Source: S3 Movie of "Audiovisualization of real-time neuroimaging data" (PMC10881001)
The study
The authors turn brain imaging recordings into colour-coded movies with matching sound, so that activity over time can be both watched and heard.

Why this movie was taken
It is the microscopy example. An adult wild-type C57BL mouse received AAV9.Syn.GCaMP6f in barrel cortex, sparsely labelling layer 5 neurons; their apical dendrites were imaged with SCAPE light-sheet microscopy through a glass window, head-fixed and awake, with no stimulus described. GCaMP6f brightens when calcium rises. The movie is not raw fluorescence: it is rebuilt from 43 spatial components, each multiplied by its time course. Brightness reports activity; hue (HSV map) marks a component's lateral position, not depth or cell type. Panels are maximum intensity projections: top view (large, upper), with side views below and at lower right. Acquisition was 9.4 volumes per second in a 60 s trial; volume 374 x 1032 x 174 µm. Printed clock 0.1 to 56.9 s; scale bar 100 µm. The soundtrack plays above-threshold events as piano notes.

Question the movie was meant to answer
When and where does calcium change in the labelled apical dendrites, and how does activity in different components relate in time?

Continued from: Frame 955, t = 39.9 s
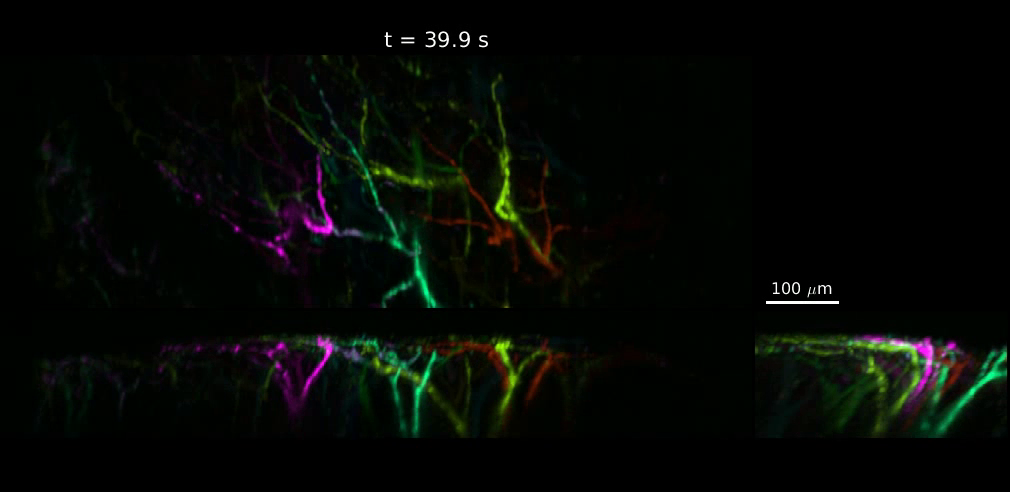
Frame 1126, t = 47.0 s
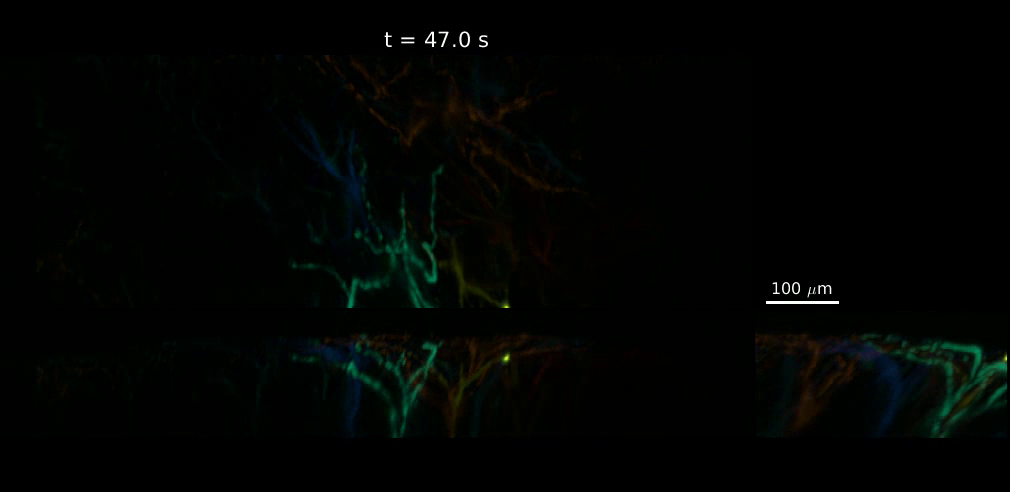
The joint restart narrows to one dominant group, then activity builds again in neighbouring dendrites before another near-lull. The interwoven dendrites have dimmed by 40.6 s, and the hooked and looped groups have lost about half their GCaMP6f signal by 40.9 s and nearly all by 41.5 s, while the two-trunk group peaks near 41.2 s. It is still bright at 42.2 s, so repeated bursts or dendritic spikes probably sustained its calcium entry. Steep processes about 500 µm away share its time course, so this component probably combines several cells.

From 42.2 s an interleaved forked arbor, an adjacent arching dendrite and the interwoven dendrites rise together, joined briefly by the first arbor. Near 43.0 s this makes the highest total signal so far. The forked and arching dendrites dim together by 44.6 s, consistent with a common drive ending, though chance overlap remains possible. A tuft some 350 µm wide then peaks almost alone at 45.9 s, its branches converging on one deep trunk.

It is weak at 47.0 s. A central group with several trunks peaked at 46.7 s and has dipped to moderate signal. Dendrites sharing the same territory thus fire at different times; cell-specific input or excitability probably sets their timing.

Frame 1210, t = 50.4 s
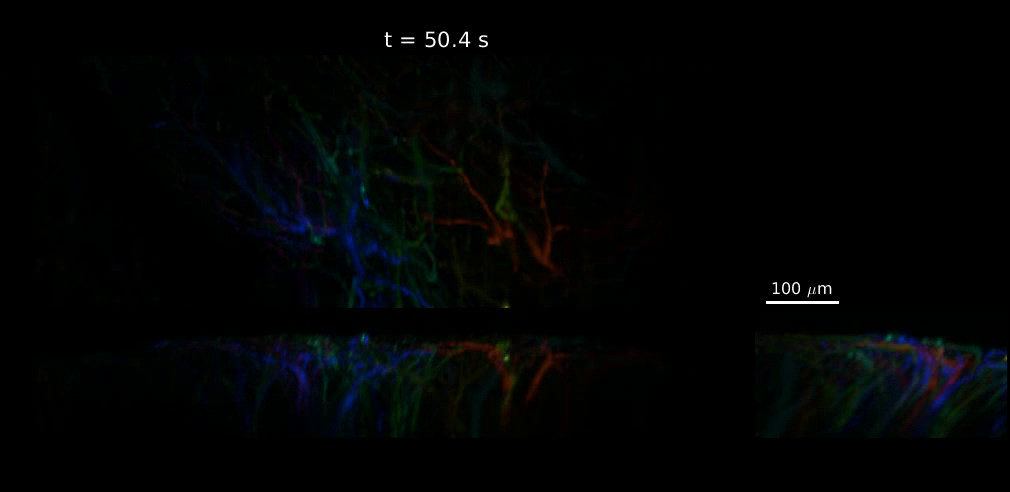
Single dendritic groups take turns firing, pass through another lull, then two separate groups restart together. The central multi-trunk group, which had dipped at 47.0 s, rebrightens: its GCaMP6f signal is strongest at 47.7 s while the wide tuft fades, then falls through 48.2 s to a faint level by 48.7 s. The dip and return fit a second burst. Before it clears, a thick arbor on its far side peaks at 48.2 s and the first arbor is starting on the other flank. This is the dendrite that opened the recording, now firing with different neighbours. It peaks near 48.9 s, its deep trunk dividing into a tuft about 200 µm wide, as one layer 5 cell's would, then dims over about a second, consistent with a brief burst or dendritic spike followed by calcium clearance.

Only weak signal remains at 49.9 s. By 50.4 s a group with at least two trunks and a forked arbor some 200 µm away have both brightened, starting within about 0.1 to 0.2 s of each other. Shared drive, perhaps arousal or long-range input, could produce such a joint restart, but other lulls ended in a single group, so chance overlap remains possible.

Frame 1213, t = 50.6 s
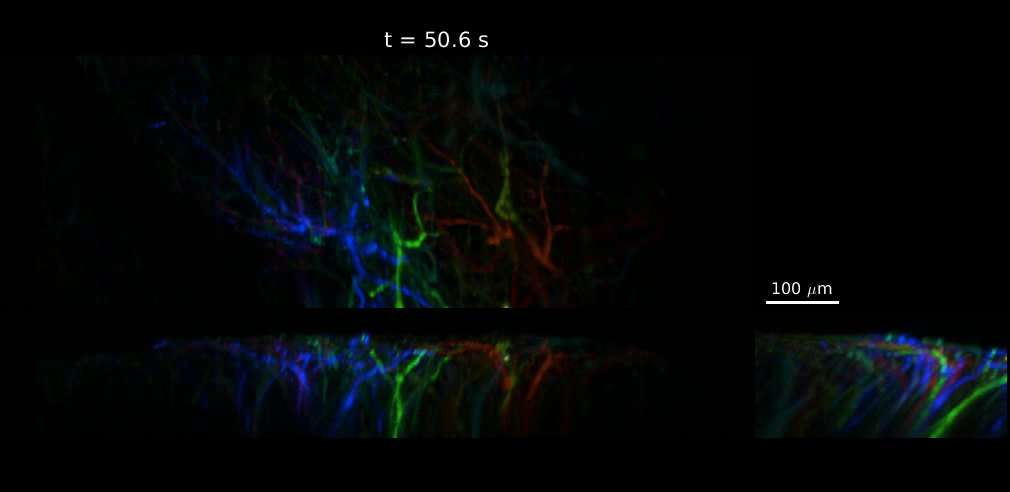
A third dendritic group joins the restart as calcium keeps rising in the two-trunk group. The compact central arbor that was bright at 10 to 12 s goes from barely detectable to bright between 50.4 and 50.6 s, about two volumes. Its trunk forks roughly 50 to 60 µm below the surface into limbs that cross the two-trunk group's branches. So fast a rise fits calcium entry during a somatic spike burst or a dendritic spike. A separate steep process nearby brightens with it, so the component may include a second cell.

GCaMP6f signal also about doubles along the two-trunk group's branches, so its event was still building at 50.4 s. The forked arbor some 200 µm away gains only about a quarter, and the multi-trunk group active earlier stays faint, which rules out a uniform display change. In the forked arbor calcium entry only slightly exceeds clearance.

As at 39.9 s, dendrites in one restart respond unequally. Shared long-range input or arousal, filtered by each cell's own inputs and excitability, could explain this; chance overlap remains possible.

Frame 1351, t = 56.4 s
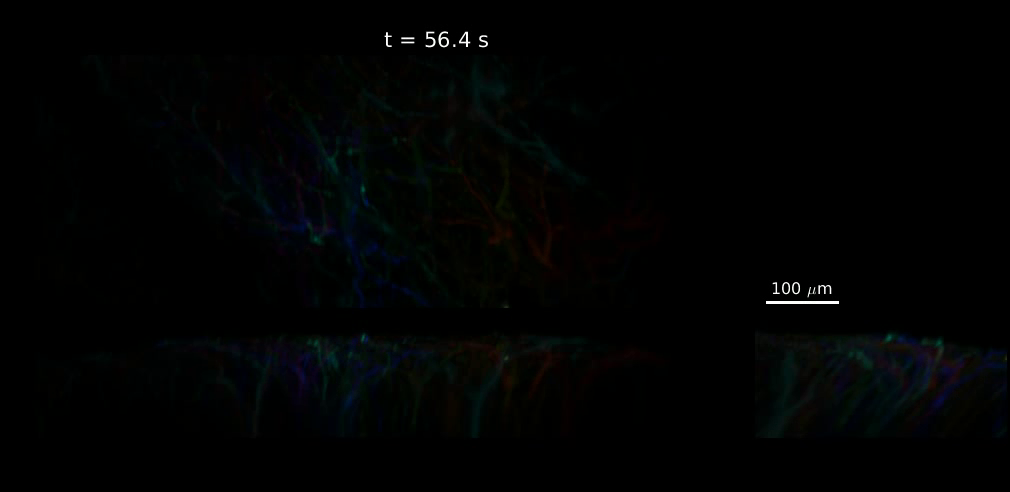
The central forked dendrite fires in two separate episodes with different partners, before activity hands over to neighbours and fades into another lull. Its GCaMP6f signal peaks near 51 s alongside the two-trunk group, has almost cleared by 52.4 s while that group stays bright, and peaks again at 53.2 s as an arching dendrite becomes active. The intervening fall points to renewed calcium entry, probably from a second spike burst or dendritic spike. The partner change supports flexible co-activity, with each cell's own inputs selecting when it joins.

The arching dendrite remains fairly bright at 54.4 s, when the central one has nearly cleared and another forked dendrite is active across its territory, with the hooked dendrite following at about 55.0 s. The arching component also carries a faint, widespread haze, so it may include neuropil or imperfect signal separation.

The field is darkest near 55.4 s. The two-trunk group then makes a small event at 55.9 s, about an eighth of its earlier peak, and by 56.4 s all these groups are weak, consistent with reduced firing and calcium clearance. Falling arousal or shared input could produce this lull; neither is measured.

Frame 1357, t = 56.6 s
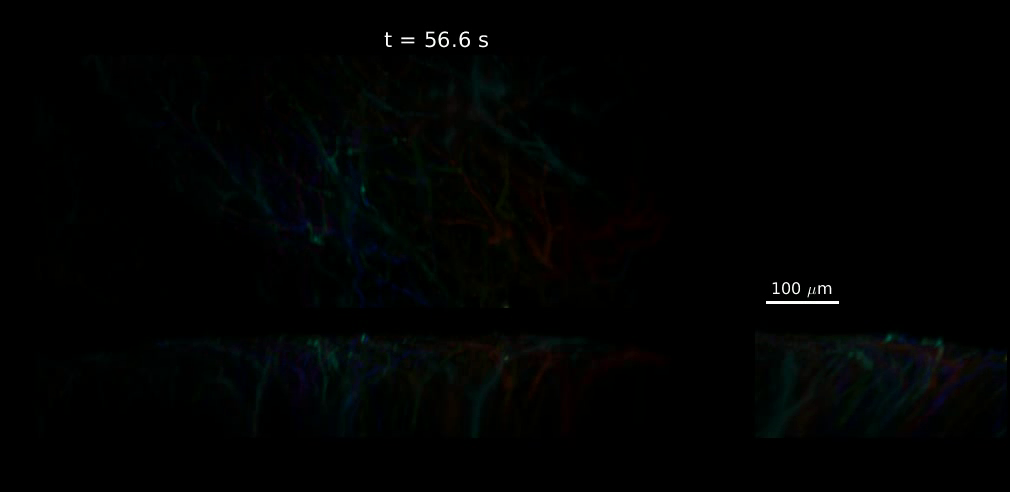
The lull continues with opposite small trends: calcium falls in dendrites that had not fully cleared, while one arbor creeps upward. From 56.4 to 56.6 s, GCaMP6f signal declines by about a fifth in the two-trunk group, along both its surface branches and its deep processes, and similarly in its neighbours. This continues the decay of its small event at 55.9 s: pumps and exchangers are probably clearing the remaining calcium, while the indicator's own slow unbinding stretches the tail. Over the same interval the broad arbor at the far side rises by about a fifth from a very low level, too little to call an event from these frames alone.

Most other dendrites hold nearly steady, so they have probably settled close to their resting calcium. When brightened sixfold, arbors across the volume appear together, which probably reflects residual baseline signal. The compact spots near the surface also persist through the lull. They belong to the central group that was intensely active from 1 to 5 s, so they are not inert; strong labelling or overlapping thick processes probably keep them visible at rest.

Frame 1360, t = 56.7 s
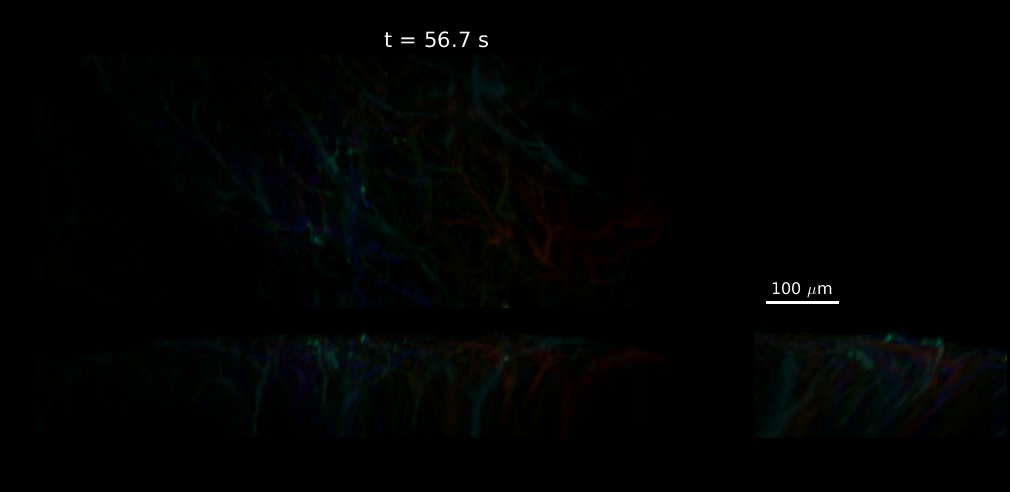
The lull holds in most dendrites over this single volume interval, but the broad far-side arbor keeps rising. Its GCaMP6f signal gains about another fifth, extending the small climb of the previous interval, while the two-trunk group slips slightly further and most other arbors change by only a few per cent. A rise in the same direction at successive volumes is more likely weak calcium entry than flicker, perhaps a few spikes or subthreshold tuft input, although the signal is still only about a tenth of what this arbor showed at its strongest.

The branches and deep trunks of many arbors remain faintly visible, so those cells are probably near baseline.

Apart from the small event at 55.9 s, the field has now been quiet since about 55 s, longer than most earlier lulls, which lasted roughly 0.4 to 1.3 s; only the weak period from about 18 to 20.4 s was longer. One long pause cannot separate a dip in shared drive, such as arousal or long-range input, from many cells happening to be silent together.

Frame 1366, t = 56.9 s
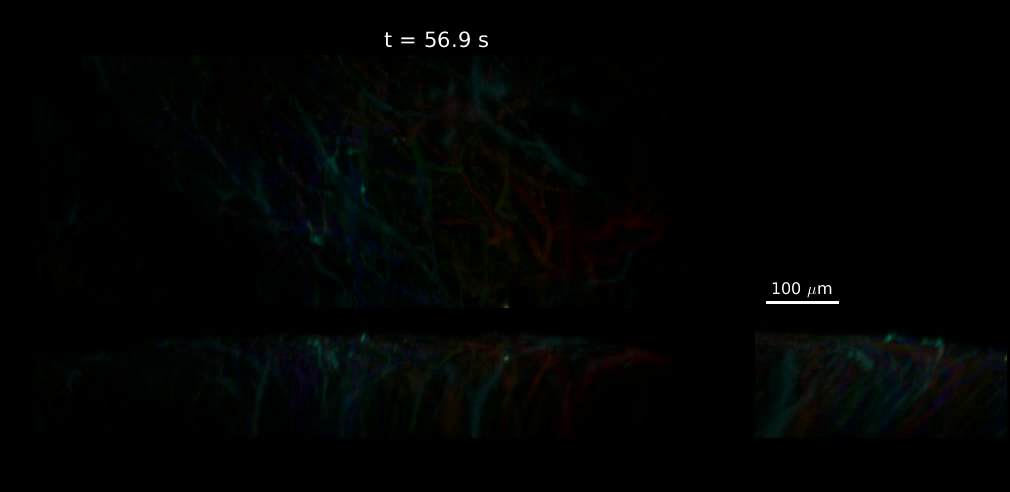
Activity starts to climb out of the lull just as the movie ends. The broad far-side arbor has brightened by roughly a half since 56.6 s, rising at each successive sample, and within the last 0.2 s a small forked arbor and the wide tuft gain about a third or more. Total GCaMP6f signal is up by about a quarter since 56.6 s, while the two-trunk group goes on clearing, so this is not a uniform display change. Calcium is probably entering several dendrites weakly, but the signals are still a small fraction of their peaks and the recording stops before an event can be confirmed.

Across the minute, spontaneous calcium events were selective, often overlapped and were separated by lulls. Fluctuating common drive filtered by each cell's own inputs could produce that pattern, but chance could too: total activity varied no more than expected if each group fired with its own independent timing. Only the onsets coincide somewhat more often than that, and not under every way of separating the groups. Arousal, whisking and input recordings would be needed to decide.

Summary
Layer 5 pyramidal neurons send apical trunks up to branched surface tufts, which combine long-range input with back-propagating action potentials. Spikes, and probably dendritic spikes, admit calcium that GCaMP6f reports; pumps and exchangers then clear it.

Starting from near-quiet at 0.1 s, one arbor brightened by 0.3 to 0.4 s and others joined within half a second. Dendritic groups then took turns, some staying bright for seconds (a central group from about 1 to 5.5 s), probably through repeated bursts. The first arbor fired again near 13, 16, 25, 32, 43 and 49 s, with changing partners. At 12.9 s several groups, including trunks about 300 µm apart, flared together. After a near-lull, a two-trunk group restarted alone at 19.0 s and more joined at 20.5 to 20.7 s. A forked arbor fired almost alone after the lull at 29.3 s, whereas lulls at 33.6, 36.9, 39.2 and 50.1 s gave way to overlapping restarts with unequal responses. Total signal peaked near 43 s. The field was darkest again near 55.4 s and began a weak climb at the very end. Shared drive filtered by each cell's inputs could explain this, but so could independent timing.

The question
Partly answered. The movie shows clearly when components are active, to about a tenth of a second, and where their dendrites lie. Single arbors (0.3 to 0.4 s, 30.1 s), distant co-active trunks (12.9 s) and near-synchronous onsets (20.5 to 20.7 s, 39.3 to 39.9 s, 50.4 to 50.6 s) show that timing ranges from solo to shared, with no steady travelling path and with changing partners.

It cannot show calcium spreading within a component, because each has one time course, nor firing order within one volume. Components may combine cells. Group signals measured from the display, with saturation and overlapping projections, gave total activity that fluctuated no more than independent, randomly timed groups would. Onsets coincided more than chance in one set of groups and only marginally in another, so shared drive is suggested at most.

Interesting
1. Several lulls end in near-synchronous restarts across 200 to 300 µm (39.3 to 39.9 s is the clearest), but others end in one group (29.3 s, 45.9 s). Arousal or long-range input could set the joint ones. The restarts are real; a common cause is uncertain. In another barrel cortex study uncued whisking evoked no robust tuft response (PMC11677229), so whisking is a weaker candidate. Test: repeat the time-shuffle analysis on the original component traces over longer recordings with pupil, whisking and local field potential, and silence thalamic or motor-cortical input.

2. Some dendrites hold high calcium for seconds, such as a far-side trunk from 9.8 to 14.0 s, and the strongest events of most groups take about 0.4 to 1.6 s to rise. Repeated bursts or dendritic spikes probably sustain them; smoothing or display saturation could contribute. Moderately sure. Test: analyse unsaturated raw traces, pair imaging with somatic recording, and block NMDA receptors locally.

3. Interwoven dendrites gain by different factors in the same restart (39.7 to 39.9 s), while distant trunks share a component (12.9 s). Co-activity may follow specific inputs more than proximity. Low to moderate confidence, since component separation could create either effect. Test: trace dendrites to their somata, extract traces per branch from raw data, and map their inputs.

